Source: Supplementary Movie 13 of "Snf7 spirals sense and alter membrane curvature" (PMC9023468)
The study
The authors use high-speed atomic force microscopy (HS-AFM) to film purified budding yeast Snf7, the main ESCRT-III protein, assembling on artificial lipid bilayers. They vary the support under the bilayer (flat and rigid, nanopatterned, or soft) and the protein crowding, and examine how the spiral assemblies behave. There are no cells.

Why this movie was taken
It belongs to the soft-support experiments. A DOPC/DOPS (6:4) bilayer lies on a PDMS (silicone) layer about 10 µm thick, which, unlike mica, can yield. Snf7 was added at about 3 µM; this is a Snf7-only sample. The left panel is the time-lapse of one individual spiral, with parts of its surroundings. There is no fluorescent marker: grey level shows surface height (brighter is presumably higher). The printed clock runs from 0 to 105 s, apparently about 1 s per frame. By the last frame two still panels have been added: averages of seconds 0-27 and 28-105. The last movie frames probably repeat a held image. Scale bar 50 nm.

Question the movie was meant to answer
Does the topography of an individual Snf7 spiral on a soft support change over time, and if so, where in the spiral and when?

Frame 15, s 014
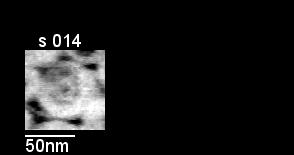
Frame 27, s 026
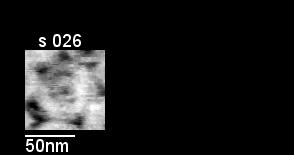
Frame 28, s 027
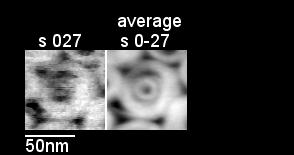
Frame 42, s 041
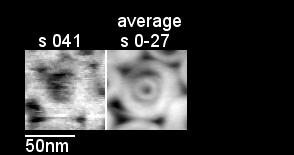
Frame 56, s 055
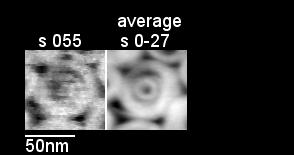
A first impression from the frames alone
The overbent innermost turn drops within about one scan, without Vps4 or other ESCRT-III subunits, and the ordered ring never returns. Seen: from 0 to 26 s the inner ring (about 17 nm across at its crest) stands above its dimple. In the 27 s scan it falls to the dimple's level. It does not re-form by 105 s, while the outer rim keeps its place; the 0-27 s and 28-105 s averages show the same two states. Known: tightly curved inner turns of a Snf7 spiral are thought to store bending energy. Inference: a quiet period followed by a step of about 1 s looks like a snap-through buckle over an energy barrier on a yielding support, not slow creep. Snf7 alone could then deform a membrane. Loss of the inner turn or tip-induced disorder would look similar, and this is one spiral.

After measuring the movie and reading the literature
Inner spiral turn drops abruptly, already published
The innermost turn of one Snf7 spiral on a soft support does drop within one or two scans, as the source paper itself reports and plots, but the images do not settle whether the membrane was pushed down or the turn was lost, and no opened movie tests what causes the drop.

Three tests the mechanism needs could not be done: no opened movie varies tip force, the mica movie could not serve as a quantitative control, and there is no calibrated height against verified bare membrane. What follows on mechanism is inference.

The observation is real, in one spiral. The innermost turn stands near rim height until about 26 s and then falls: ring minus rim goes from -9 to -53 grey, the best change-point is 27 s, and the best ramp is one frame long. The scan at 26 s is already partly lowered, so it takes one to two scans. The rim keeps its level. None of 719 identical masks elsewhere changes by more than 15 grey, against 52 at the spiral. The ordered ring does not return.

It is also the paper's own result. Fig. 8a-d plots this spiral, and the text reports the sudden loss of the innermost ring into an indentation, by Snf7 alone and never on mica.

The snap-through inference is partly supported, by other spirals. In 7 of 7 downward events in Movies 14-17, ring and floor fall together; Movie 17, with Vps2/Vps24, is slower. In one of four Snf7-only spirals (Movie 16) the centre drops four times and returns four times, always between consecutive frames and between repeated levels. That fits two states separated by a barrier. It does not identify the force, and the clock of that movie disagrees with the figure's arrow.

I first read Movie 13 as two steps, with the floor deepening only at 89 s. That came from a fixed central mask and does not survive: the pit opens about 6 nm off centre, and when followed it deepens at 27 s. It partly refills at 44-61 s and becomes central and deeper at 89 s. The text calls the decrease continuous; the stages are visible but unremarked in its kymograph.

Some measurements go against a pushed-down membrane. In none of four Snf7-only spirals is the averaged pit clearly below the darkest gaps between spirals; Movie 14 is marginal, and only Movie 17 is clear. The pit is below the median gap in all 14 blocks of Movies 14 and 15, so the gap test is not decisive either way. Depth after the drop also relaxes or fluctuates.

I judge out-of-plane rearrangement most likely (about 65%) and loss or disordering of the turn next (about 25%). The headline is published; what is left is a small detail of one spiral.

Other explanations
1. Loss or disordering of the innermost filament without membrane indentation, about 25% for Movie 13. FOR: ring falls to roughly the old dimple level; 0 of 4 Snf7-only averaged pits clearly below the darkest gaps; ring never re-forms. AGAINST: followed floor deepens at s27 and refills at s44-61; Movie 16 reverses, though reversible binding of a plug is not excluded.
2. Tip-induced push or damage, about 8%. FOR: imaging force is not given in the Methods read; streaky frames. AGAINST: change confined to the centre; surround correlation 0.93 at s26-28 and surround detail 20.5 then 19.8; Movie 16 reverses. Not excluded: no movie varies force.
3. Display scaling, drift or splice, about 2%. AGAINST: rim unchanged, no repeats before s105, 719 placebos. Per-frame median subtraction is part of the authors' pipeline but shifts all pixels alike.
Slow creep: not supported at s27; best ramp is one frame long. Movie 17 is slower, about s51-57.

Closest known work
PMC9023468 (opened): nearest, the same event and the same conclusion. Left over as new: only the off-centre pit, its refilling and its recentring in one spiral.
PMC6806514 (opened, passages): simulated tense flat spiral alone does not deform a membrane significantly; a filament tilt switch does. Bears on the spring explanation.
PMC9612822 (opened, passages): simulated flat-to-buckled transition from composition change, cites the source; not Snf7 alone.
PMC4073282 (opened, passages): conical ESCRT-III spirals in Vps4-depleted cells; static, mixed subunits.
Chiaruttini 2015 (loaded spiral springs): seen only in a reference list, not opened.

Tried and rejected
Two-step reading (ring at s27, floor only at s89): rejected by the followed-pit test and by 7 of 7 sibling events. Display rescaling, drift, duplicates: rejected. Slow ramp at s27: rejected. Whole-movie step score: not discriminating, replaced by the local change. Movie 3 mica control: centre step scores reach 4.5, close to the 4.7 of the event, with other scaling, filtering and 2 s frames, so it neither supports nor refutes absence on mica. Stable final depth: not upheld; tracked pit relaxes -99 to -61 in Movie 14 and ranges -38 to -110 in Movie 15. First script failed on an import.

